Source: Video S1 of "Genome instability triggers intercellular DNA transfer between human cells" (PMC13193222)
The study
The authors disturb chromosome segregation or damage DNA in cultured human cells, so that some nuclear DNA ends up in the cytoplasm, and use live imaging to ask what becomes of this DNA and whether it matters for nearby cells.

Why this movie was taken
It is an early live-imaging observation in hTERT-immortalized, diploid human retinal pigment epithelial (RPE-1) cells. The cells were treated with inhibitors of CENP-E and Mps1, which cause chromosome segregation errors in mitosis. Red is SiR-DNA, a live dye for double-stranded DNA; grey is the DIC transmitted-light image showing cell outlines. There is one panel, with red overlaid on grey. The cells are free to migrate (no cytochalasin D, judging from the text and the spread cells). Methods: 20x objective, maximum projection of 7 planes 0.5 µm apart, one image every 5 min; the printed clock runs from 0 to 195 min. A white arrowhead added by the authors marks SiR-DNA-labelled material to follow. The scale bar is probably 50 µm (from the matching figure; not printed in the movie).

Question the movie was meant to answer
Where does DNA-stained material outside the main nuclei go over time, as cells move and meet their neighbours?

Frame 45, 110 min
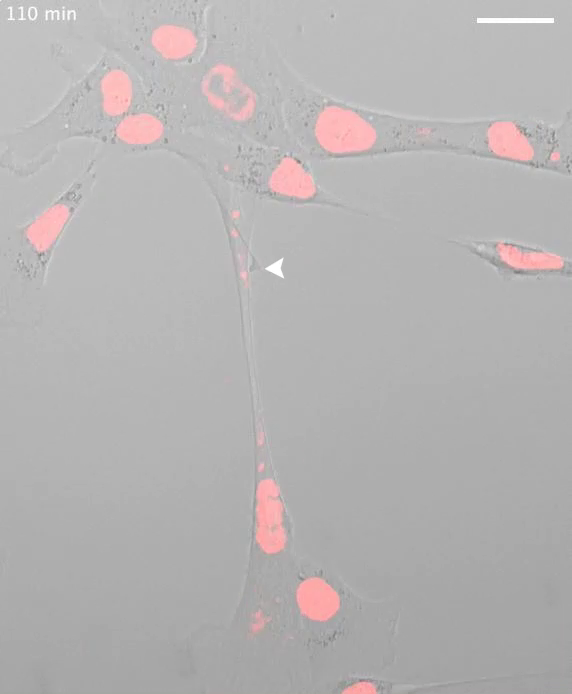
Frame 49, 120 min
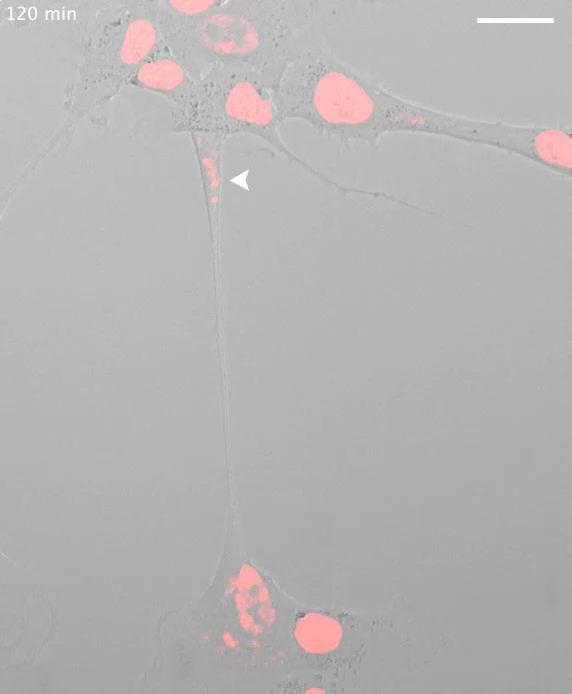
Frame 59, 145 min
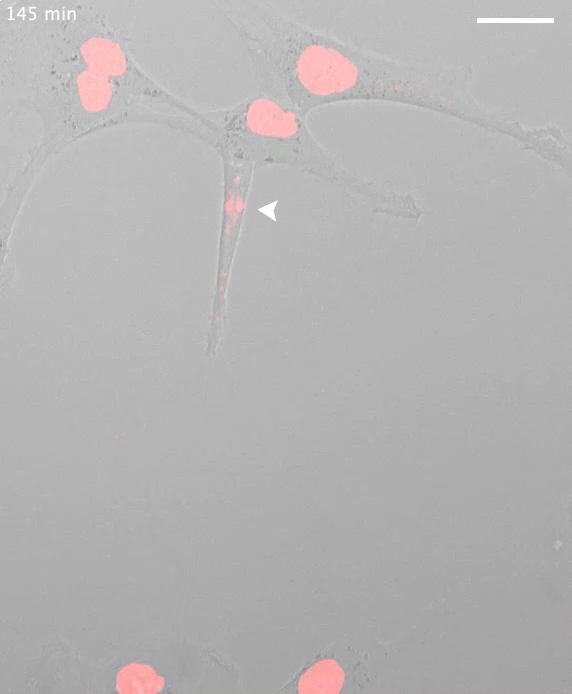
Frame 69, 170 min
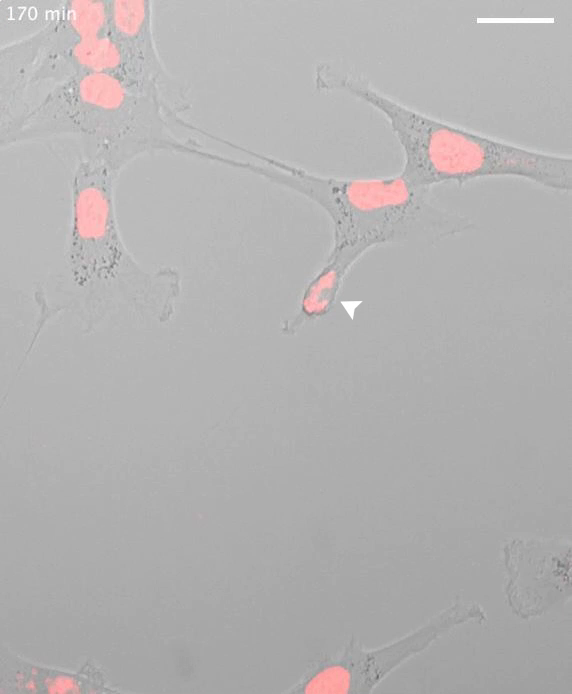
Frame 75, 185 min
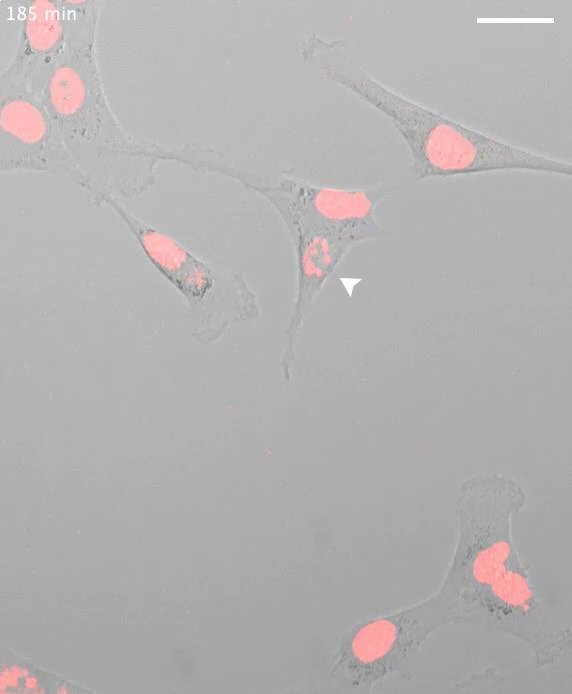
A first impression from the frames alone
Extranuclear DNA ends up in a nucleated cell by way of a broken-off process rather than as a released particle. Seen: the DNA specks move away from the apparent parent nucleus along the strap, the thread is no longer continuous at about 135 min, the DNA-bearing stub stays on the upper cell for about 35 min, recoils, is enclosed by that cell's outline by 185 min and travels with it at 195 min. Inference: a motile cell can hand over DNA together with a large parcel of its cytoplasm by leaving a torn tail on a neighbour. This would differ from nanotube, exosome or apoptotic-body routes, because the DNA might never meet the medium. The background does not explain this route. Overlap without entry is not excluded.

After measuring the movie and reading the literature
Torn cell tail may leave DNA with neighbour
In one filmed case, a group of DNA specks stayed beside neighbouring cells while the cell they seemed to come from crawled away, the connecting thread snapped, and the stump holding the DNA was later pulled into a neighbour's outline; the film cannot show whether the DNA truly entered.

A cell with a micronucleus crawls away from a cluster but stays attached by a strap, in which SiR-DNA specks appear from about 90 min. How do they end up with another cell? Two-colour membrane, cytosol and 3D tests would decide this and cannot be run here, so entry is untested. There is one event in this movie and none in five others, of which only two are fair tests.

What is seen. While the apparent donor nucleus moves from 117 to 527 pixels away (100-130 min), the upper group of specks stays about 140-156 pixels from a nucleus in the upper cluster. The future recipient, a granule-rich cell, slides over the strap at 100-115 min, after the strap already spanned to a different cell's sheet. The thread is faint at 130 min and at background by 135 min. The stump then stays long, spreads at its tip, and carries the DNA out to 200 pixels from the recipient nucleus. It snaps back between 165 and 170 min and rounds into a dark-rimmed bulge. By 190-195 min no separate rim is visible and the DNA moves with the recipient. The first reader's description holds, except that the recoil is late.

What speaks against the simple story. A second speck group lay at the donor end at 110 min and was nearly gone at 115 min, while the upper group gained signal. My centroid left that group out. Travel up the thread is therefore possible, as the authors propose. Signal also grew after the break, so it does not measure DNA amount. The stump behaved like a living process of an upper cell, and it is not certain that the specks are the arrowed micronucleus.

What is inferred. The likeliest account is a tail stuck to neighbours, stretched, torn, and kept by one of them. Mixing of cytoplasm, enclosure in a vacuole, and mere overlap cannot be told apart.

The paper uses this event as its first example of nanotube-like transfer and says such tubes form when touching cells move apart. Its figure jumps from 120 to 170 min, omitting the break and stump. Tube formation by dislodgement is established; tail fragmentation, migrasomes and trogocytosis are known from abstracts. What remains new is the torn, DNA-bearing tail end kept by a neighbour, in one case; I found no such description in limited searches. Scale and clock are doubtful, so I give pixels and clock minutes only.

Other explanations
1. Transfer along an open tube, the paper's reading (about 25%). For: specks in a thin connection; donor-end specks vanish as the upper group brightens at 110-120 min. Against: the upper group holds its place relative to the upper cells while the donor moves away, and it is still in the stump after the break. May coexist with tearing.
2. The strap belonged to an upper cell throughout (about 15%). For: spreading tip, then late contraction, of the stump. Against, for the recipient only: it arrived after the strap existed. The pale-ring-nucleus cell is not excluded.
3. Other origins (about 10%). The arrowed micronucleus meets the nuclear edge at 75-85 min and tiny specks appear in the strap at 90 min; a pale speckled nucleus near (402,367) px at 70 min is no longer seen at 85 min. Origin of the specks is thus inferred.
Separate question, the final state: overlap without entry (about 30%) or enclosure in a vacuole cannot be told from cytoplasmic entry. Dark rim at 170-180 min, none visible at 190-195 min.
Artefact: duplicate frames, display saturation and doubtful scale exist but do not create the break.

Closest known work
Nearest opened, outside the source: PMC9143920, a review: touching cells move apart and leave a thread (cell dislodgement), and DAPI-stained cargo was seen in tubes between laryngeal cancer cells. PMC13237313 (opened) also names dislodgement as a formation mode. What is left as new: the thread breaks and its DNA-bearing end stays with a neighbour.
PMC13193222 (opened; source): same event, read as nanotube transfer; break not described in what I read.
Abstracts only: PMC7842960 and PMC7842913, migrating cells fragment when rear detachment fails, Bartonella-driven, no DNA handover; PMC7617726 and PMC9786993, migrasomes on retraction fibres; PMC8161413, trogocytosis; PMC12067285, nuclear DNA transfer in a transmissible cancer.

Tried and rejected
DNA signal as mass conservation: failed, it rises before and after the break. DIC line as fusion marker: not consistent. Station-keeping relative to the recipient alone: does not hold at 100-115 min (102 to 48 px), so I compared with the pale-ring nucleus as well. Drift: fixed background shifted 0.2 px or less, but the frame-to-frame part of that script failed; the distances are relative. Immediate elastic recoil: rejected, retraction comes about 35 clock minutes after the break. Repeat in other movies: none in 5. Speeds in um/min are not relied on.

